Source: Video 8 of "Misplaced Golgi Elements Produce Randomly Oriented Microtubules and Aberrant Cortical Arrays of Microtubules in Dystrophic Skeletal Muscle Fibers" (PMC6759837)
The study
The authors compare microtubules and Golgi elements (small stacks of Golgi cisternae) in the cortex, the thin layer under the surface membrane, of skeletal muscle fibers from wild-type mice and from mdx mice, which lack dystrophin and model Duchenne muscular dystrophy. They film fluorescent microtubule markers in live fibers isolated from a foot muscle, the flexor digitorum brevis.

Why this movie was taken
It is a close-up of one microtubule-organizing center (MTOC) and its surroundings in a wild-type fiber; Video 9 is the mdx counterpart. The green signal is most likely GFP-tubulin, which labels microtubules along their length; the file's own caption does not name the marker. Single panel, confocal, fibers kept at 37°C. The paper's related recordings were taken at 93 frames per minute (about 0.65 s per frame), but the rate is not confirmed for this clip. No clock or scale bar is visible, and the fiber axis direction is not marked.

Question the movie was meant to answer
Where, when and in which directions do microtubules grow around a single MTOC in a wild-type fiber?

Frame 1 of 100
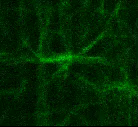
A muscle fiber builds its cortical microtubules without a classical centrosome. In other work on these fibers, microtubules grow from the nuclear envelope and from small Golgi elements scattered beneath the membrane, which serve as MTOCs. They run mostly along and across the fiber, forming a loose grid that supports transport and cell shape. Each polymer adds tubulin at its plus end and can abruptly shrink back, so the grid persists while its members turn over. Dystrophin, present in this wild-type fiber, binds microtubules in vitro and is thought to help order them; the mdx counterpart tests its loss. The movie asks where and in which directions new microtubules emerge.

At the start, the MTOC already carries several microtubule arms. Tubulin signal, presumably GFP-tubulin, is strongest in a short, thick bar at the center, probably several overlapping microtubules plus the nucleation site. Thinner strands continue from both ends of the bar, another meets one end almost at right angles, and a short spur leaves its flank. An oblique strand points toward the center, but its connection is faint, perhaps because it leaves the focal plane. A second bright junction nearby may be another MTOC or simply a crossing. One frame cannot show polarity or growth.

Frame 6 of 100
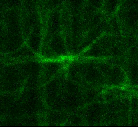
The MTOC keeps its layout over these five frames, about 3 s if the related recordings' rate applies, while individual microtubules around it appear to change length. The central bar and its flank spur persist, as expected if a fixed site anchors overlapping polymers. The arm continuing the bar toward the second junction's side probably grows: its detectable end creeps outward, mostly after frame 3. If this is one microtubule adding tubulin, its plus end points away from the MTOC, but sliding or a strand settling into focus would look similar.

Meanwhile, the faint strand between the MTOC and the second junction fades, its inner end seeming to withdraw toward that junction. This would fit a microtubule rooted there and shrinking, although it may also have left focus. The oblique strand now connects more visibly to the center, supporting the earlier suspicion that its gap reflected focus or weak signal. No new arm clearly emerges yet.

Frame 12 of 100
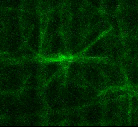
Microtubule growth away from this MTOC now shows along two arms on opposite sides. The oblique arm's outer end advances stepwise over these six frames (about 4 s if the assumed rate holds), lengthening the arm by roughly a quarter while its base stays near the bar. That pattern favors tubulin addition at an outward-pointing plus end. Sliding of the whole polymer is less likely, though a tilted filament coming into focus could contribute. On the spur's flank, a diagonal strand rooted beside the spur also lengthens in small steps, by about a third, and outward growth explains it equally well. Both directions are diagonal to the grid, so even a wild-type MTOC seems to support some off-axis growth.

The flank spur holds its length until about frame 10, then reaches slightly farther in frames 11 and 12. By contrast, the arm continuing the bar makes no net advance; its end only fluctuates, so the growth I inferred earlier has paused or was partly focus. The bar persists, consistent with a stable anchor whose microtubules lengthen independently.

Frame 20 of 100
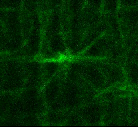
The oblique microtubule arm has switched from growth to net shortening. Its outer end holds through about frame 15, then withdraws mainly between frames 16 and 19, leaving the arm roughly a fifth shorter while its base stays beside the MTOC. This looks like a catastrophe, in which the plus end probably loses its stabilizing GTP-tubulin cap and loses subunits. The distal part also dims, so tilting out of focus remains possible. The end does not retreat further by frame 20, but a rescue cannot be claimed yet.

On the spur's side, the diagonal microtubule keeps growing while the oblique one shrinks. Its tip reaches a neighbouring grid strand by about frame 17, at roughly twice its length near the start, and then stops. Opposite changes in two arms at the same time argue against one shared focus shift and fit independent dynamic instability.

The flank spur dims and loses most of its small earlier gain. From about frame 17, a short stub persists on the opposite flank; it may be a newly nucleated microtubule, although a faint strand already ran that way. The bar and its continuing arm stay put.

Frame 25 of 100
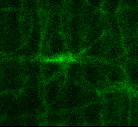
Microtubules on both flanks of the MTOC are now lost within a few frames of each other, while the site itself persists. The oblique arm holds its length until frame 22, then its strong tubulin signal pulls back to a stub about half as long by frame 24, so the earlier shortening was not followed by a lasting rescue. A faint strand still marks its former path, suggesting the arm held at least two overlapping microtubules and only the shorter one remains well labelled in focus; I had treated it as one polymer.

The diagonal microtubule on the spur's side also turns to shrinkage. Its tip leaves the grid strand after frame 22 and retreats toward the MTOC, giving up nearly half its length by frame 25, several times faster than it grew. Fast retreat from the outer end is what a catastrophe predicts.

The arm continuing the bar recedes and dims from about frame 22 and is barely detectable by frame 25; a local focus shift could explain this loss and the dimming of the oblique arm. Meanwhile, the flank spur lengthens outward through frame 25. The MTOC thus loses and gains microtubules in different directions at once.

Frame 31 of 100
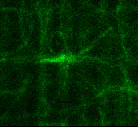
The flank spur is growing steadily outward while the diagonal microtubule beside it finishes shrinking. The spur's tip advances in small steps through the whole interval, a sustained extension from a fixed base that best fits a plus end pointing away from the MTOC. The diagonal's tip keeps retreating toward its base and is gone by frame 30, completing its catastrophe.

The oblique arm returns. Its strong stub barely changes through frame 27. At frame 28 labelled polymer appears along much of the path, more than doubling the visible length in one step, and the tip then creeps outward to frame 31, back to about its earlier farthest reach. The jump is far faster than the creep, so a standing polymer probably settled into focus, or a faint one became detectable; the slower advance fits tubulin addition.

The arm continuing the bar also comes back, flickering and then reaching clearly outward in frame 31, so a focus shift probably contributed to its loss and to the oblique arm's.

Away from this site, a microtubule entering from beyond the field creeps toward the second junction, so its plus end probably points that way.

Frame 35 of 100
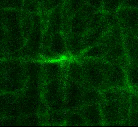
The flank spur is now the MTOC's most active microtubule. Its tip advances in every step through frame 35, adding about a quarter of a bar length in these four frames (under 3 s at the assumed rate). The extension is dim but steady and tip-led, so outward plus-end growth explains it better than refocusing.

At the end of the bar opposite the oblique arm, the strongly labelled polymer also extends outward in small steps from frame 32, to roughly a fifth of a bar length farther by frame 34, then holds. It follows a faint strand already present, so a new microtubule may be elongating along an older one, although sliding or refocusing would look similar.

The oblique arm's outer half fades without a retreating tip: in frame 32 a gap opens mid-arm while the far segment remains, and by frame 35 only a bright stub and a diffuse trace are left. Depolymerization from the tip would not produce that order, so tilt out of focus is likelier. The stub lengthens slightly, supporting a separate, shorter polymer there. The arm continuing the bar dims in parallel, consistent with shared defocus.

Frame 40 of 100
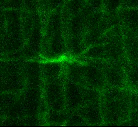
The MTOC now extends microtubules in at least three directions. The flank spur keeps its steady advance and by frame 40 is well over twice its starting length, which makes it the clearest case of sustained outward growth here.

A short microtubule also grows at a shallow angle between the bar's continuing arm and the spur's flank. A weak projection there in frame 35 becomes a distinct strand by frame 37, and after a less distinct frame 38 its tip ends slightly farther out in frames 39 and 40. An existing polymer settling into focus could contribute.

The oblique arm's stub is continuous from frame 36 with a thinner strand that bends away from the diagonal and reaches farther out by frame 40, while the far diagonal segment stays offset from it. My single arm with a mid-arm gap was therefore probably at least two microtubules, one of them growing along the bent path.

At the bar's other end, a thin strand reaches beyond the strongly labelled part and a side strand makes a fork. At the second junction, the microtubule advancing from beyond the field arrives by about frame 39.

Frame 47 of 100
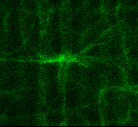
The MTOC sends out a second microtubule beside the flank spur as the spur completes a long run of growth. The spur's tip keeps advancing to about frame 45, crosses an oblique grid strand, and is then continuous toward the edge of the field; since about frame 20 it has added roughly one bar length (about 16 s at the assumed rate). Next to it, on the bar side away from the oblique arm, a weak projection becomes a distinct strand by frame 42, and its tip reaches farther by about frame 45, then roughly holds. It runs nearly parallel to the spur and at right angles to the bar. Stepwise lengthening from a fixed base fits an outward-pointing plus end, perhaps guided by the spur, though lateral separation of bundled polymers could help reveal it.

The shallow-angle microtubule makes little further advance; it dims and swings slightly away from the bar's axis. At the forked end, the side strand fades.

At the second junction, a sharp right-angle corner becomes distinct from frame 43. I had already followed one limb growing in from outside, so the corner is probably two microtubules meeting, not one bent polymer.

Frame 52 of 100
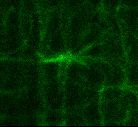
The MTOC mostly holds its existing microtubules over these five frames, about 3 s at the assumed rate, and I see no convincing new outgrowth. The shallow-angle microtubule keeps its length and connects more strongly to the bar by frame 52, probably through overlap or better focus, so its growth remains paused. The spur stays long. The shorter microtubule beside it holds through frame 51, then dims without a clear tip retreat.

The oblique arm's straight path becomes continuous in frame 49, while the bent path is still faintly present and is clear again in frame 50. The straight far segment has largely faded by frame 52. Polymer could not be rebuilt and removed that quickly over such a length, so focus or small sideways movements explain the switching, and two microtubules still account best for the two paths.

At the forked end, the thin outward strand fades after frame 47 and the bright bar ends slightly shorter, consistent with shrinkage or defocus. The side strand is clear again. At the second junction, the microtubule that grew in from outside shows just past the corner and waits there.

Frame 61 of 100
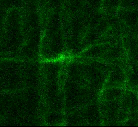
The MTOC loses the shallow-angle microtubule abruptly while others grow around it. The shallow-angle strand is still distinct at frame 53, is mostly gone by frame 55 and does not return. Fast loss after a long pause fits catastrophe, although the missing retreat steps leave defocus possible. On the flank away from the oblique arm, the microtubule beside the spur resumes growth from about frame 53, and its tip ends clearly farther from the bar.

At the second junction, the microtubule that grew in from outside continues past the corner from about frame 55 in small steps. It heads obliquely toward the MTOC's side, so its plus end points that way and the corner is a crossing. At the bar's far end, a bright strand also extends toward the MTOC, from well out along the grid at about frame 50 to the bar by about frame 61, where the side strand disappears. This inward advance probably follows an older polymer, with the arriving plus end pointing at the site.

The oblique arm forks at frames 57 and 58, and the bent microtubule's tip creeps outward. Later it is continuous, while the straight one fades.

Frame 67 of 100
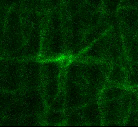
The MTOC's two oblique microtubules trade places. At frames 63 and 64 the straight and bent paths fork from a shared base, then the bent one fades sharply by frames 65 and 66, while the straight one becomes continuous and brightens by frame 67. The straight polymer was already there in faint segments, so refocusing or sideways realignment explains its return better than growth; the bent one may have depolymerized or swung against its neighbor.

The microtubule beside the spur keeps growing: its tip reaches clearly farther by frame 65, curving away from the spur, and a faint end lies farther still in frame 67. Steady extension over the last dozen frames or so supports an outward-pointing plus end.

At the center, a short curved strand appears by frame 66 and sharpens in frame 67, hooking from the bar's oblique-arm end toward this flank. It could be a newly nucleated microtubule, or an older one bending; I see no advancing tip to decide.

Near the second junction, the strand heading toward the MTOC's side gains length by frame 62, then holds and dims from frame 65, so its growth has paused. The bar stays anchored.

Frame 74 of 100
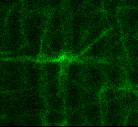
The MTOC now connects with more microtubule signal at the bar end opposite the oblique arm. The faint outward strand there strengthens along its length, clearly from about frame 71, and is prominent and continuous by frame 74. A microtubule may have elongated along the older one, but I cannot follow a tip, so growth in either direction, sliding or refocusing remains possible.

Near the second junction, the strand heading toward the MTOC's side is clear at frames 68 and 69, so its earlier dimming did not mean loss. Its end then draws back over frames 70 to 72 to a stub just past the crossing, erasing in about three frames what took roughly eight to build. Retreat from the tip, faster than growth, fits catastrophe, and the shrinkage stops near the crossing.

The straight oblique microtubule dims, then sharpens by frame 72 with its reach unchanged, suggesting a paused polymer changing focus. The curved strand at the center fades after frame 68, leaving little support for lasting new nucleation. The microtubule beside the spur also switches from growth to shrinkage: its curved end recedes after frame 69 and has lost roughly a third of the length by frame 74. The bar persists through these changes.

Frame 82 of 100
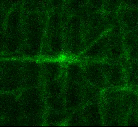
The MTOC is losing microtubule from the flank facing away from the oblique arm, while a new one emerges nearby. The microtubule beside the spur keeps receding toward the bar, mostly by frame 77, and its curved end splays from the straighter spur. It then holds to about frame 79 before dimming. Plus-end shrinkage fits the first phase and continues the retreat that began near frame 70; sideways bending or defocus may explain more of the later dimming. The long spur also reaches less far from about frame 80.

From frame 78 a short projection leaves the bar's oblique-arm end, pointing obliquely toward the second junction, near where the shallow-angle microtubule was lost. Its tip lies slightly farther out every frame or two, so renewed outgrowth from the same region is more likely than an older polymer coming into focus, though the gain is still small. By frame 82 a faint trace lies farther along that direction, but it is offset from the projection and may be a separate strand running into the junction.

The oblique microtubule dims and returns with nearly unchanged reach. The outward strand at the bar's other end also persists, so its gain was not momentary.

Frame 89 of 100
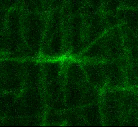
The MTOC's oblique microtubule has probably resumed growth. After frame 82 its thin end becomes detectable farther out, fluctuates through frame 87, then advances in frames 88 and 89 to make the arm roughly a quarter to a third longer. The base stays near the bar, so an outward-pointing plus end fits best, although the early gain may be faint polymer coming into focus. The new outer part bends off the diagonal toward the bar's own direction, perhaps deflected by the grid strands it meets there.

The short projection aimed toward the second junction also keeps growing from the bar. Its tip moves outward in small steps, and by frame 89 it is a distinct, gently curved microtubule well over twice its length at frame 78. Growth led by the outer tip, from a base that stays put, makes the MTOC its likely origin. A separate faint strand, already running into the second junction from farther along the spur's side, is visible at frames 85 to 88 and lies across its path.

The spur's tip draws back toward the bar by frame 88, probably a partial shrinkage. The strand beyond the bar's other end loses signal without shortening, so defocus or loss of an overlapping polymer is likely.

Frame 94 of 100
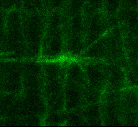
The oblique microtubule loses some of the length it had just gained. Its bent outer part drops out by about frame 91, leaving the clearly labelled arm about a sixth shorter. A faint trace of that part flickers back in frames 93 and 94, so retreat from the tip and defocus both remain possible.

The microtubule growing from the bar toward the second junction's side advances only a little more to about frame 93. The faint strand it crosses dims, so the gap to the junction is not bridged by one polymer. On the neighbouring flank, the spur starts to regrow: after its retreat, its tip moves outward again by frame 94, which fits a rescue.

At the bar's opposite end, the perpendicular strand on the oblique arm's side sharpens and reaches farther from the bar by frame 94. This could be outward growth along an older polymer. Beside the outward strand there, a parallel microtubule's end creeps toward the MTOC, so its plus end probably points inward and it likely arose elsewhere.

At the second junction, one strand withdraws from the corner by frame 91 while the other stays, as expected if the corner is a crossing of two microtubules.

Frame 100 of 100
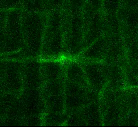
A microtubule from outside keeps growing toward the MTOC while the oblique one shortens. The strand parallel to the outward one at the bar's far end advances in small steps through most of these frames, and its tip curves off the bar's line by frame 99. Steady extension supports an inward-pointing plus end, so not all growth here starts at this site. The oblique arm's end draws back mainly between frames 94 and 97, leaving it about two-fifths shorter than at its recent farthest reach, with its base in place. Fast retreat from the tip makes this a convincing catastrophe, perhaps with some defocus.

The spur regrows most of the length it had lost, reaching the grid strand it crossed before. The microtubule aimed toward the second junction is continuous from the bar by frames 97 and 98 and then holds short of it; having lengthened from the bar outward, it most likely originates at the MTOC. The perpendicular strand I thought was growing fades by frame 99.

The bar persists to the end: a lasting site with short-lived arms, along the grid and off-axis. Focus changes still leave some apparent events unsettled, but tip-led growth is clear along several of the arms.

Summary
Muscle fibers organize cortical microtubules from dispersed sites; other work links such sites to Golgi elements (PMC9917663), which are not labelled here. In this wild-type fiber, one MTOC kept a tubulin-rich bar throughout, about 64 s at the unconfirmed rate, while attached microtubules changed around it. A diagonal microtubule grew until frame 17 (10 s), then shrank faster than it had grown and was gone by frame 30 (19 s). The flank spur grew steadily from about frame 20 to 45 (12-29 s), adding roughly one bar length; a second microtubule beside it grew from about frame 35, paused, reached farther by frame 66 (42 s), then receded from frame 70. A shallow-angle strand grew by frame 40 and vanished by frame 55 (35 s). The oblique arm, probably two microtubules on straight and bent paths, grew by frame 12, shortened by frame 25, lengthened again to frame 89 (57 s) and shrank mainly at frames 94-97 (60-62 s). The site thus persisted while its arms grew and shrank independently, as dynamic instability predicts.

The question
The movie answers this in large part. Growth leaves the MTOC in several directions: nearly perpendicular to the bar (the spur, frames 20-45, and its neighbor, about 35-66), along the oblique diagonal (7-12 and, less certainly, 82-89), along the diagonal on the spur's side (about 5-17), at a shallow angle (35-40), and toward the second junction's side (78-93). These episodes start at different times and partly overlap. Not all local growth starts here: a microtubule reached the bar's far end from the grid (about 50-61), another approached beside the outward strand (about 88-100), and one grew in from beyond the field through the second junction (about 20-62). The fiber axis is not marked; evenly spaced cross-bands run perpendicular to the bar and, if they follow the sarcomeres, the bar lies along the fiber and the spur across it. Focus changes obscure some tips, and one site cannot establish wild-type behavior.

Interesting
The microtubule that grew through the second junction shrank back at frames 70-72, and its visible end stopped near the crossing. A cross-link or Golgi element there might halt shrinkage. I am confident of the growth and retreat, but not of the cause. Imaging Golgi and tubulin together, or cutting the crossed strand with a laser, could test this.

Microtubules repeatedly used nearly the same tracks: the straight oblique path (frames 12, 31, 74 and 89), and the spur's path, which regrew after a partial retreat (about 91-99). A surviving polymer or fixed cortical attachment may guide regrowth. I am moderately sure of the reuse, but not of its cause. Dual imaging of tubulin and EB3, with fast z-stacks, could separate regrowth from refocusing.

Microtubules grew toward the MTOC as well as away from it (frames 50-61 and 88-100). Neighbors on one track may therefore have opposite polarity, which could let motors carry cargo both ways. I am fairly confident of the inward growth, but not of the neighbors' polarity. EB3 tracking would test this.

